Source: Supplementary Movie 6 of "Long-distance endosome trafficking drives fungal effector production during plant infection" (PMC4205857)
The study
The authors study early endosomes in hyphae of the corn smut fungus Ustilago maydis during infection of maize. They use a synthetic protein, EAP, made of a non-motile kinesin-1 motor head fused to an endosome-binding Phox domain, and place it under promoters active at different infection stages.

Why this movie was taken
It compares two strains at two stages of infection inside plant tissue. Both express GFP-Rab5a, which labels early endosomes (bright signal, greyscale). Top row: crg1EAP, with EAP under an arabinose-induced promoter, active early in infection and repressed after 2-3 days. Bottom row: mig1EAP, with EAP under a plant-induced promoter, active from about 3 days post infection (dpi). Left column: 2 dpi; right column: 6 dpi. So EAP is expected top left and bottom right. Live fluorescence imaging, 70 frames; the printed clock runs from 00.000 to 09.445, read as seconds (about 0.14 s per frame). Scale bar 5 µm.

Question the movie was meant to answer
How do the Rab5a-labelled endosomes behave over time in each strain at each stage of infection?

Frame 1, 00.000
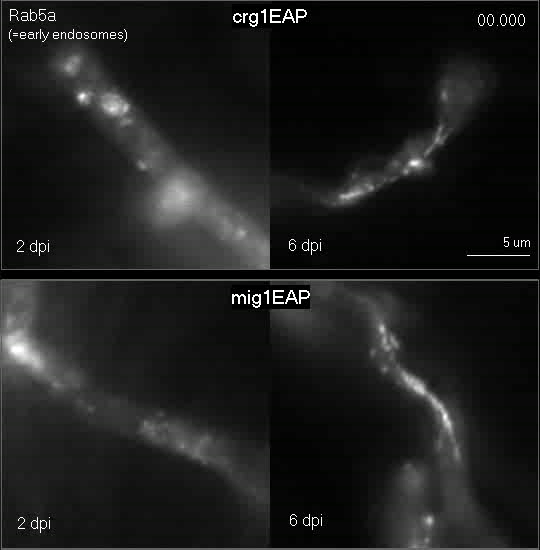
Early endosomes are the organelles on view, small Rab5a-coated membrane compartments inside fungal hyphae growing in maize tissue. From other work in *U. maydis*, kinesin-3 and dynein carry them in opposite directions along microtubules over many micrometres, and this traffic helps distribute cargo such as ribosomes and is linked to signalling between hyphal tip and nucleus. EAP should act as a tether: its Phox domain probably binds PI3P on the endosome, while its kinesin-1 head grips the microtubule without stepping. The experiment asks whether switching this tether on early (crg1EAP, 2 dpi) or late (mig1EAP, 6 dpi) stops endosome motility at that stage only, each strain's other stage serving as its comparison.

In this frame, endosomes in the crg1EAP hypha at 2 dpi gather in a few large, bright clumps, whereas in mig1EAP at 2 dpi they are mostly finer and fainter puncta, apart from one bright patch. At 6 dpi, mig1EAP endosomes line up in a dense strand along the hypha, as expected if they are held on microtubule bundles. Yet crg1EAP at 6 dpi, with EAP presumably repressed, also shows linear arrays, which moving endosomes on tracks could produce. Arrangement alone therefore cannot reveal tethering; motion must decide.

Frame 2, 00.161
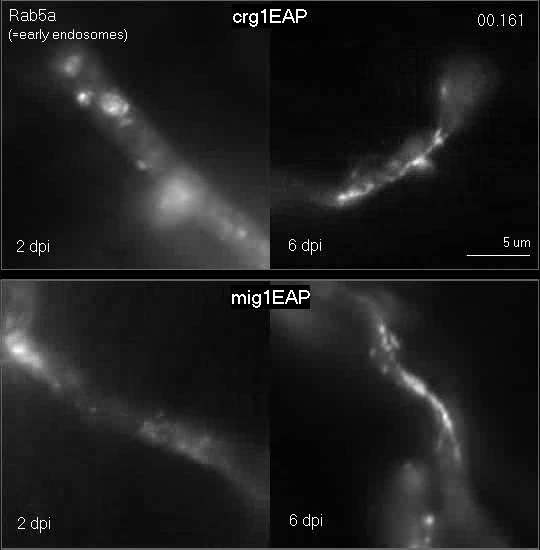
Endosome traffic already seems to differ with EAP expression, within 0.16 s. In crg1EAP at 6 dpi, where the tether should be repressed, the lone endosome inside the rounded end shifts a few tenths of a micrometre deeper, and Rab5a signal in the neck condenses into a brighter bead slightly nearer the bend. The row of endosomes behind the bend keeps its overall layout. In mig1EAP at 2 dpi, before EAP is expected, a faint punctum in the sparse stretch moves about 0.3 µm toward the endosome-rich stretch, although the signal is dim and the first frame is coarse.

Where EAP should be present, the endosomes hold their places. The clumps in crg1EAP at 2 dpi keep their positions and shapes, and the dense strand in mig1EAP at 6 dpi is nearly unchanged, as a rigor-like microtubule anchor would predict.

From other work, these endosomes travel at roughly 2 µm/s, so about 0.3 µm per interval. Motor transport fits steps of this size, but one step cannot establish a run.

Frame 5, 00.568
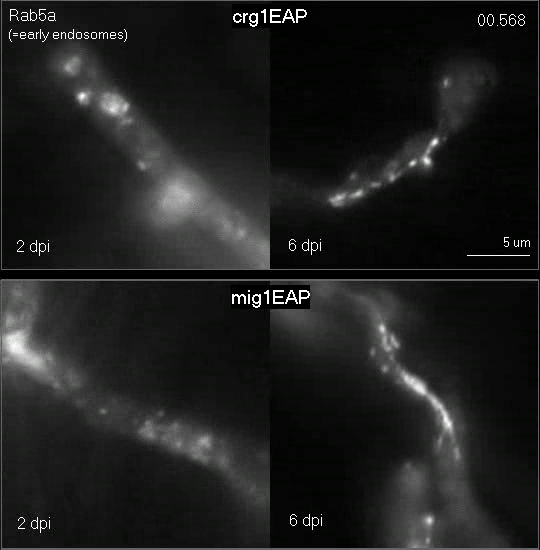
Early endosomes are being transported where EAP should be absent, and individual displacements can now be followed. In crg1EAP at 6 dpi, one endosome moves about 0.6 µm farther into the rounded end of the hypha, then slows. Meanwhile the far end of the endosome row extends a similar distance the opposite way, and the bright patch near the bend separates into two bodies. The row becomes discrete beads, though slightly sharper focus probably contributes. Opposed movements at roughly 1.5–2 µm/s fit kinesin-3 and dynein sharing a track, but microtubule polarity is unseen, so neither motor can be assigned.

In mig1EAP at 2 dpi, a faint punctum probably shifts about 0.8 µm along the hypha. The general brightening there more likely reflects focus than new Rab5a recruitment.

In contrast, the clumps in crg1EAP at 2 dpi and the strand in mig1EAP at 6 dpi stay in place. That supports EAP anchoring, although about half a second cannot exclude pausing.

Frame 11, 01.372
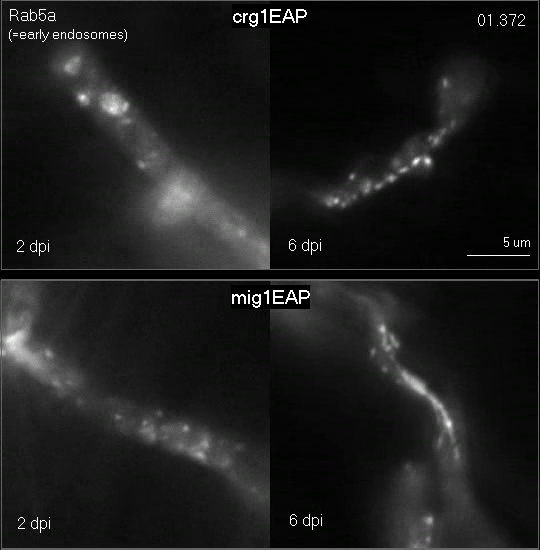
Endosomes in crg1EAP at 6 dpi now show two-way traffic past the bend. One bright endosome stays parked at the bend. Its neighbour runs about 1 µm away from the rounded end, and another probably comes out of the neck, passes the parked one and follows about 1 µm behind. At the same time Rab5a signal in the neck draws out into a streak and then fainter beads, which reach about 1.5 µm farther toward the rounded end. Farther back, another endosome runs about 1.5 µm from the outer row toward the bend. Passing and crossing like this fit several tracks or motors at work in one region. The endosome already inside the rounded end barely moves, so pausing also happens without the tether.

In mig1EAP at 2 dpi, the isolated punctum advances about 1.3 µm toward the endosome-rich stretch at roughly 1.7 µm/s, a sustained motor-like run.

Where EAP should be active, the crg1EAP clumps keep their places. In the mig1EAP strand one bright endosome near the fork shifts about 0.6 µm, joins its neighbour and stays there; the rest, including the separate puncta, hold still through 1.4 s. Such limited local adjustment fits anchoring better than free transport, although stillness alone cannot show that microtubules are the anchor.

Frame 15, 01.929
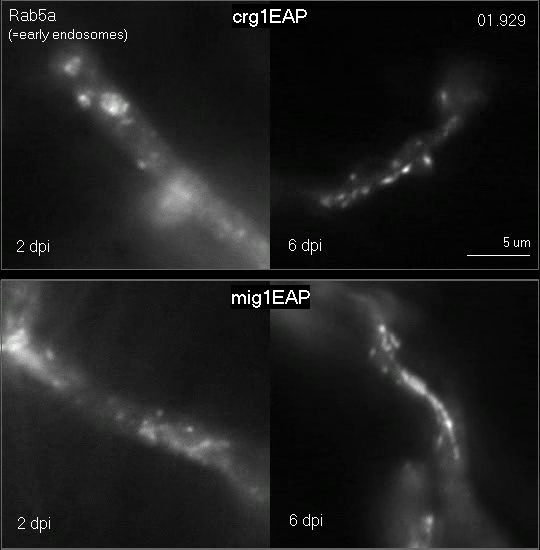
An early endosome in crg1EAP at 6 dpi now reverses direction. The one in the rounded end that had paused travels about 1 µm back toward the neck in 0.4 s. The pause was therefore a turning point rather than permanent capture. In *U. maydis* such turns come either from dynein binding to a kinesin-3-driven endosome or from kinesin-3 hopping to an oppositely oriented microtubule (PMC4148197); the two look the same here. At the bend, one bright endosome stays put while its neighbour travels about 1 µm away from the rounded end. Another, coming from the outer row, reaches a spot midway along the row and stops. Fainter signal in the neck shifts toward the rounded end, so traffic there is two-way.

In mig1EAP at 2 dpi, the endosome that has been running toward the dense stretch also turns: it stops about 0.5 µm farther on, rests for roughly 0.1 s, then moves about 0.3 µm back. Within the dense stretch, puncta merge into short bars, which movement or overlap could produce.

Endosomes in crg1EAP at 2 dpi and mig1EAP at 6 dpi remain in place, apart from slight blurring of the clumps. Over the time two untethered endosomes need to stop, turn and run, none visibly leaves, further favouring anchoring over ordinary pausing.

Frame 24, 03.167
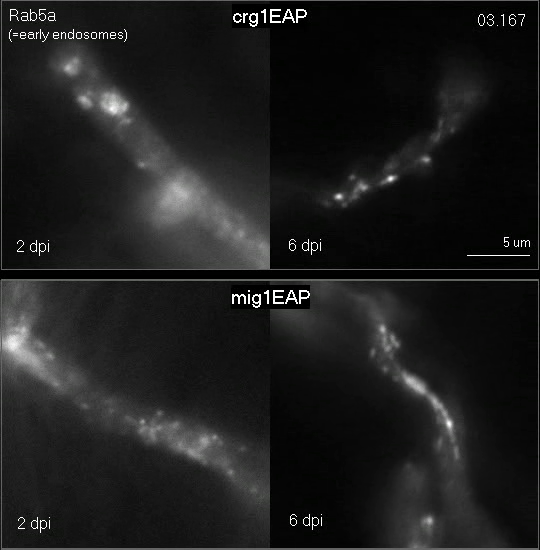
Untethered endosomes run back from both ends of the crg1EAP hypha at 6 dpi. The endosome that had turned in the rounded end completes a run of about 2.5 µm, at up to roughly 2.5–3 µm/s, and slows among faint puncta in the neck. At the opposite end of the row, a bright body forms and moves about 0.8 µm toward the bend. Endosomes reaching the midway spot from both sides pile up there beside one that stays parked, so its brightness probably reflects crowding rather than fusion. The bend endosome also holds still, so motion in this hypha is intermittent.

In mig1EAP at 2 dpi, transport turns toward the bright patch. The endosome that had just reversed runs nearly 3 µm that way at about 2.3 µm/s, and a second follows it out of the dense stretch. From the opposite side, another endosome runs into view and travels more than 2 µm toward the dense stretch. Directed runs therefore occur before EAP should be expressed.

Endosomes in crg1EAP at 2 dpi and mig1EAP at 6 dpi keep their arrangement, small isolated puncta included, so the immobility is not explained by clump size or crowding alone. The one exception is a shift of about 0.5 µm at one end of the dense strand in mig1EAP, after which it is still again.

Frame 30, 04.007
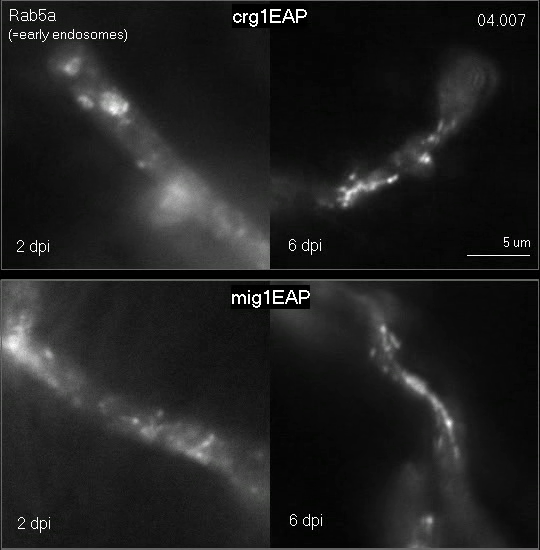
Untethered endosomes in crg1EAP at 6 dpi now regroup instead of running far. At the far end of the row, the bright body moves about 0.8 µm toward the bend, at roughly 1 µm/s, and joins the neighbouring cluster. Beads also leave the parked midway body and spread the opposite way to fill the gap, so within about 0.8 s separate accumulations become a nearly continuous, branched file. Rab5a signal in the neck stretches into streaks, and a bead then appears about 1 µm closer to the bend, probably an endosome running back. The bend endosome stays put throughout, so endosomes within one hypha pause and start independently. The rounded end, now better focused, shows only diffuse fluorescence and no new arrival.

In mig1EAP at 2 dpi, another endosome runs from the edge of the dense stretch toward the bright patch, while the one that entered from the opposite side travels about 2 µm farther and merges with the dense stretch. A third moves about 0.6 µm out of the dense edge and stops. Puncta in the dense stretch line up obliquely, probably along a track.

Endosomes in crg1EAP at 2 dpi and mig1EAP at 6 dpi still hold their arrangement after 4 s, apart from slight changes in sharpness, consistent with sustained anchoring.

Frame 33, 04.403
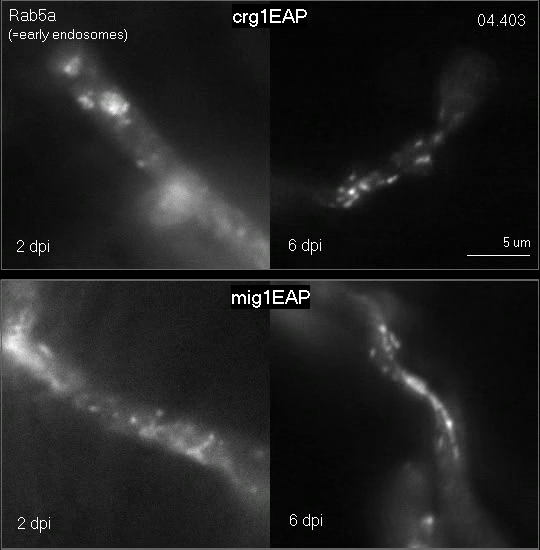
Untethered endosomes in crg1EAP at 6 dpi now run back out of the neck while the file at the far end comes apart. The streaks beside the rounded end give way to separate endosomes nearer the bend. The leading one moves about 1 µm, fast at first and then slowing, like the earlier reversal, so dynein and kinesin-3 probably stay available in this region. At the far end, the continuous branched file resolves within 0.4 s into a bright body ringed by smaller endosomes. The accumulation therefore probably reflected temporary crowding rather than fusion, although dimming from slight defocus could accentuate the gaps. The endosome at its bend-facing end holds still, and the bend pair barely moves.

In mig1EAP at 2 dpi, net traffic in the sparse stretch turns round. The last endosome running toward the bright patch fades out, several small puncta line up, and the leading one starts back toward the dense stretch. Several neighbours pause, including the endosome parked at the dense edge.

Endosomes in crg1EAP at 2 dpi and mig1EAP at 6 dpi show no visible displacement, so the contrast with EAP expression persists.

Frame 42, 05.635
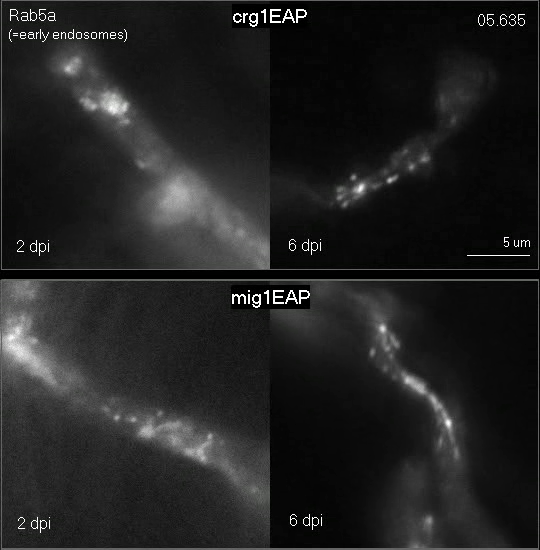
Endosomes in mig1EAP at 2 dpi now run in convoy within one hypha, before EAP should be expressed. In the sparse stretch, three set off one after another toward the dense region, each travelling roughly 1.5–3 µm at about 2–3 µm/s, and the leaders stop behind an endosome that holds still. Shared direction and spacing suggest one track or a bundle. Beside the bright patch another endosome moves about 1 µm the opposite way, into the patch, at about 1 µm/s and then more slowly. The endosome beside the dense stretch never moves, so immobility is possible without the tether; only its collective, sustained form points to EAP.

In crg1EAP at 6 dpi, the brightest accumulation shifts about 0.8 µm toward the bend, while the midway endosome ahead of it stays put. The neck clears except for one endosome, and the bend endosomes respace, suggesting that the returning endosomes joined them.

Endosomes in crg1EAP at 2 dpi and mig1EAP at 6 dpi do not run. The smaller crg1EAP clump has, however, gradually drawn out into two lobes about 0.7 µm apart. Movement this slow fits endosomes straining or jiggling on an anchor, or local rotation of the clump, rather than a motor-driven run.

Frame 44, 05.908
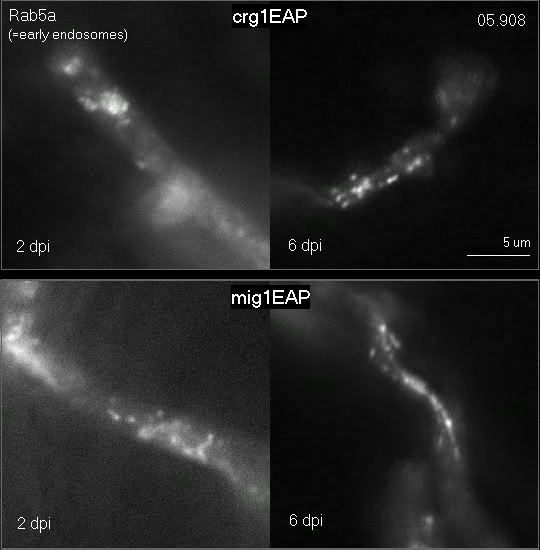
Untethered endosomes in crg1EAP at 6 dpi set off from both accumulations in opposite directions within 0.27 s. The bright body near the far end draws out toward the bend within about 0.15 s, then resolves into separate beads spread over roughly 0.8 µm. It was therefore probably several crowded endosomes, some starting runs while others held back. Meanwhile a bend endosome travels about 0.6 µm away from the rounded end at roughly 2 µm/s, closing on a neighbour that has not moved. The bright midway body between them and a faint neck endosome stay put, so transport is still recruited endosome by endosome, not by bulk cytoplasmic flow.

In mig1EAP at 2 dpi, the last endosome of the convoy in the sparse stretch catches up with the one ahead, so that the two form one elongated body. The dense stretch becomes more beaded, with a new bright spot midway along it, probably an arriving endosome, though its origin cannot be traced.

Endosomes in crg1EAP at 2 dpi and mig1EAP at 6 dpi keep their arrangement, still consistent with anchoring.

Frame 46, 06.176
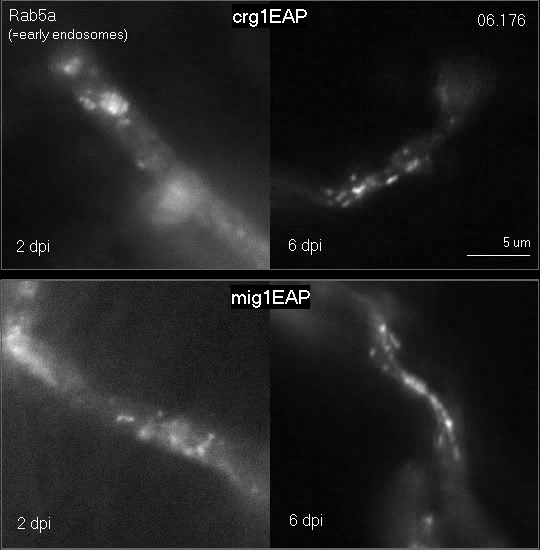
Untethered endosomes in crg1EAP at 6 dpi now shift mostly away from the rounded end, so the spreading toward the bend just before was brief. Over 0.27 s, Rab5a signal in the far accumulation draws back into one compact bright body, mainly in the first half, while the outermost endosomes advance about 0.4–0.5 µm beyond the previous end of the row. The endosomes that left the bend also continue a few tenths of a micrometre the same way. Some endosomes probably reversed and others set off, though overlap hides individual paths. The midway body and the neck endosome stay put, arguing against whole-hypha drift.

In mig1EAP at 2 dpi, the trailing endosome in the sparse stretch closes on a nearly stationary neighbour, moving roughly 0.4 µm until the two form a short bar. They may simply be queuing on one track; nothing here shows fusion. The new bright spot in the dense stretch has stayed, consistent with an arrival that paused.

Endosomes in crg1EAP at 2 dpi and mig1EAP at 6 dpi do not visibly move, which still favours anchoring.

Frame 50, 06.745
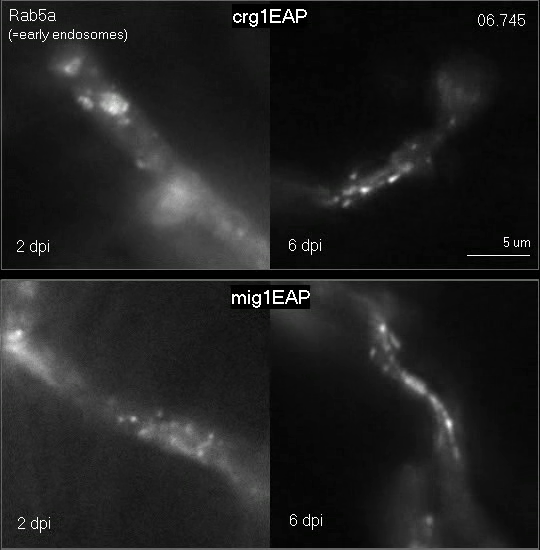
Untethered endosomes in crg1EAP at 6 dpi converge on the parked midway body from both sides. The bright body in the far accumulation moves about 0.5 µm toward the bend, reversing the shift that came just before, and the endosomes behind it close up. From the other side, the group that left the bend runs on for about 0.7 µm away from the rounded end, dimming and drawing out as it approaches the midway body, probably because its endosomes separate or leave focus. The two groups move in opposite directions within about 4 µm of each other, as motors of both polarities or an anti-polar microtubule bundle would allow; such bundles lie in the middle of *U. maydis* hyphae (PMC5476193). The neck endosome still holds.

In mig1EAP at 2 dpi, the short bar resolves within about 0.15 s into two separate endosomes, which then stay about 1 µm apart, confirming queuing over fusion. The dense stretch breaks into finer puncta, and its recent bright spot fades, probably by dispersal or defocus.

Endosomes in crg1EAP at 2 dpi and mig1EAP at 6 dpi do not translocate; the drawn-out smaller crg1EAP clump shortens again, as local relaxation on an anchor, or slow rotation, would produce.

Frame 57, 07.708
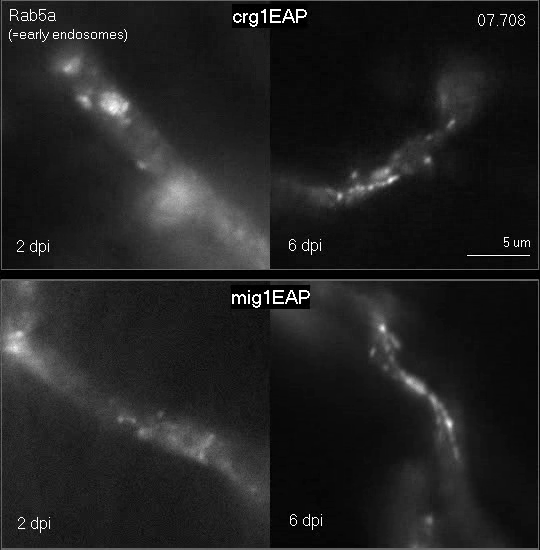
Untethered endosomes in crg1EAP at 6 dpi now spread back along the hypha toward the rounded end. One leaves the far accumulation and runs about 1.5 µm toward the midway body in 0.8 s; another probably turns short of the midway body and runs about 1.4 µm back to the bend at roughly 2 µm/s, where a bright endosome reappears. A third appears on the path to the neck and moves the same way. A few go the opposite way, ending as a bright bead at the outer end of a file of small, evenly spaced beads, although the row as a whole withdraws by nearly 1 µm. The accumulations therefore exchange endosomes in both directions, with a net shift toward the bend. The midway body stays parked. The neck endosome stays near its place but brightens and elongates, perhaps as another joins it.

In mig1EAP at 2 dpi, the sparse pair draws closer, separates and then becomes joined by fainter signal, as if jostling on one track. In the dense stretch one endosome probably runs about 1.5 µm toward the far side, where puncta align into an oblique bar, while general dimming probably reflects focus.

Endosomes in crg1EAP at 2 dpi and mig1EAP at 6 dpi still hold their positions through this redistribution, as anchoring predicts.

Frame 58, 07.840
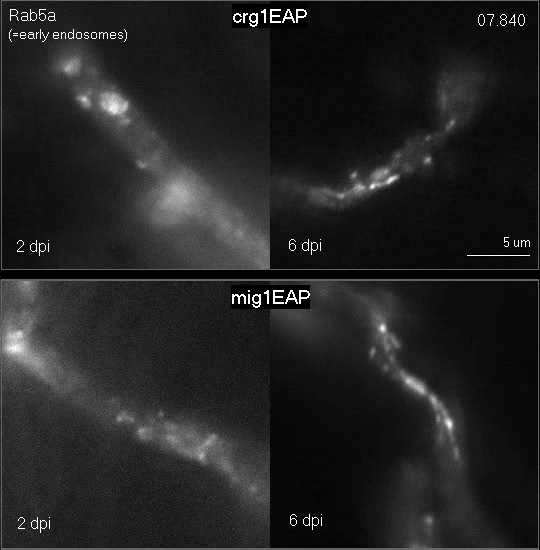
Untethered endosomes in crg1EAP at 6 dpi are already leaving the evenly spaced file, within 0.13 s. The beads nearest the bend run together into short bright streaks behind the parked midway body, and the bright endosome at the far end dims and shifts slightly toward the bend. At roughly 2 µm/s an endosome covers only about 0.3 µm in this time, so the longer streak, well over 1 µm, probably reflects several neighbours closing up or blurring as they move, not one long run. The movement is probably toward the bend, but one step is too little to be sure. The bend endosome holds still, while the neck endosome stretches a little toward the bend.

In mig1EAP at 2 dpi, the sparse pair stays put while faint signal appears between its members, perhaps a third endosome. The oblique bar persists and looks sharper, so this alignment has lasted at least briefly.

Endosomes in crg1EAP at 2 dpi and mig1EAP at 6 dpi show no displacement, but so short an interval adds little to the case for anchoring.

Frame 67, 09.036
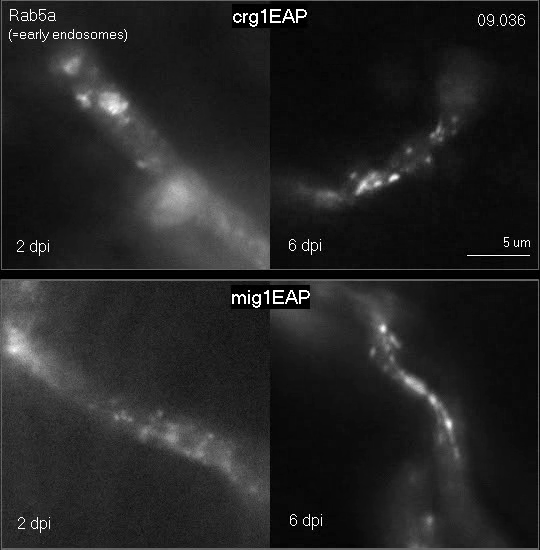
Untethered endosomes in crg1EAP at 6 dpi gather at two places, just behind the neck and in a compact accumulation beside the midway body. One endosome leaves the neck and runs about 1.5 µm toward the bend in 0.65 s, then turns back; others come from the side of the rounded end, and together they form a bright cluster by the end. At the far end, the outer row thins over the first 0.3–0.5 s as its endosomes move toward the bend. In the last 0.25 s an elongated bright body stands out at the inner edge of the emptied stretch, although the whole hypha also comes into sharper focus then. The bright midway endosome hardly moves for the full 1.2 s, so neighbours crowd behind it.

In mig1EAP at 2 dpi, the oblique bar disperses into puncta, and a faint punctum in the sparse stretch probably moves about 1 µm toward the bright patch, consistent with continuing transport.

The clumps in crg1EAP at 2 dpi hold still. In mig1EAP at 6 dpi most endosomes do too, but one now slides along the strand, from near its fork toward the thick part, about 1 µm in 0.9 s. This is slower than most untethered runs and is the first sustained movement where EAP should be on. It may be an endosome with too little EAP to hold it; the rest of the strand does not follow.

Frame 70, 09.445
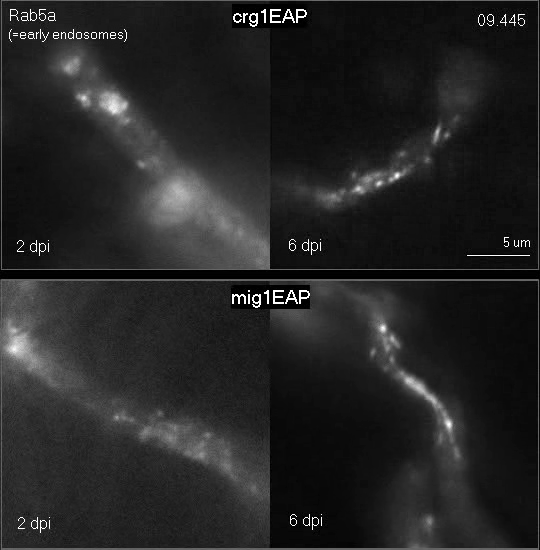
Untethered endosomes in crg1EAP at 6 dpi spread out again, so the compact accumulation behind the bend was short-lived. Over 0.4 s its elongated body resolves into beads. By the end, fainter endosomes link it to the far end of the row, about 1–2 µm farther from the rounded end, while the midway endosome at its front creeps about 0.3 µm toward the bend. Some probably ran outward, though faint signal had remained there and changing focus may add to it. In the neck, the cluster condenses into a streak about 1 µm long, probably endosomes aligning on a shared track.

In mig1EAP at 2 dpi, the faint punctum in the sparse stretch disappears and the dense stretch blurs, through movement or focus.

Endosomes in crg1EAP at 2 dpi hold their places. In mig1EAP at 6 dpi the single sliding endosome moves about 0.4 µm more and reaches the thick part of the strand, while its neighbours stay. Across 9.4 s, motility therefore follows expected EAP absence, not infection stage or strain, with this one clear exception. That supports stage-specific anchoring that is strong but not complete, although each condition is one hypha and neither EAP nor microtubules are visible.

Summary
Early endosomes in *U. maydis* are carried both ways along microtubules by kinesin-3 and dynein (PMC4148197). EAP should override this by linking the endosome, probably through PI3P, to the microtubule through a motor head that cannot step. Where EAP should be absent, endosomes kept moving. In crg1EAP at 6 dpi, one already in the rounded end moved deeper until 0.57 s, paused, then ran about 2.5 µm back into the neck by about 2.9 s. Others crossed at the bend, converged on a parked midway body, exchanged between accumulations (4.0–7.8 s) and clustered behind the neck by 9.0 s. In mig1EAP at 2 dpi, one endosome ran about 2.5 µm toward the dense stretch, turned at about 1.8 s and ran nearly 3 µm back by 3.2 s; between 4.4 and 5.9 s three followed one another toward the dense stretch and queued. Runs were mostly about 1–3 µm/s. Where EAP should be present, the crg1EAP clumps at 2 dpi and the mig1EAP strand at 6 dpi kept their arrangement, apart from small local shifts and one late slide of about 1.4 µm in mig1EAP.

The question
Endosomes move where EAP should be off (crg1EAP at 6 dpi, mig1EAP at 2 dpi) and stay essentially in place where it should be on (crg1EAP at 2 dpi, mig1EAP at 6 dpi). The bright pattern about 4 s apart stays closely similar in both EAP-on hyphae (correlation about 0.87 and 0.95) and much less so in both EAP-off hyphae (about 0.59 and 0.53). Because the pattern swaps between strains, neither infection stage nor strain alone explains it. Comparing 0.000, 1.929, 3.167, 5.635 and 9.445 shows this. The movie answers the behavioural question clearly for all four hyphae, although mig1EAP at 2 dpi is dim and its later runs are harder to follow. Mechanism is only supported: EAP and microtubules are unseen, each condition is one hypha, and poor cell health or lost tracks could also stop motion.

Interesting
First, anchoring is not absolute. In mig1EAP at 6 dpi one endosome slides from near the fork of the strand to its thick part at about 1 µm/s (from about 8.1 s to 9.445), after single shifts of about 0.5 µm near 0.4–1.0 s and 2.8–3.1 s. I am confident of the movement. It may carry too few EAP molecules, or its track may move. Imaging tagged EAP together with Rab5a and labelled tubulin would tell these apart.

Second, some endosomes stay parked where EAP should be off: one beside the dense stretch in mig1EAP at 2 dpi and a small one beside the outer row in crg1EAP at 6 dpi do not move for essentially the whole movie, and a midway body in crg1EAP stays from about 1.9 s while others join and leave it. They could be docked, lack motors, or carry leaked or residual EAP. Longer tracking with labelled motors and EAP, beside a strain without EAP, would help.

Third, immobile endosomes form clumps in crg1EAP at 2 dpi but a strand in mig1EAP at 6 dpi, and the smaller clump slowly draws out into two lobes about 0.7 µm apart by 5.6 s, then mostly closes up by 7.7 s. EAP dose, microtubule layout or hyphal stage could set the arrangement, and a flexible anchor, a bending track or rotation the slow stretching. Three-dimensional tracking with and without microtubule depolymerisation would distinguish these.

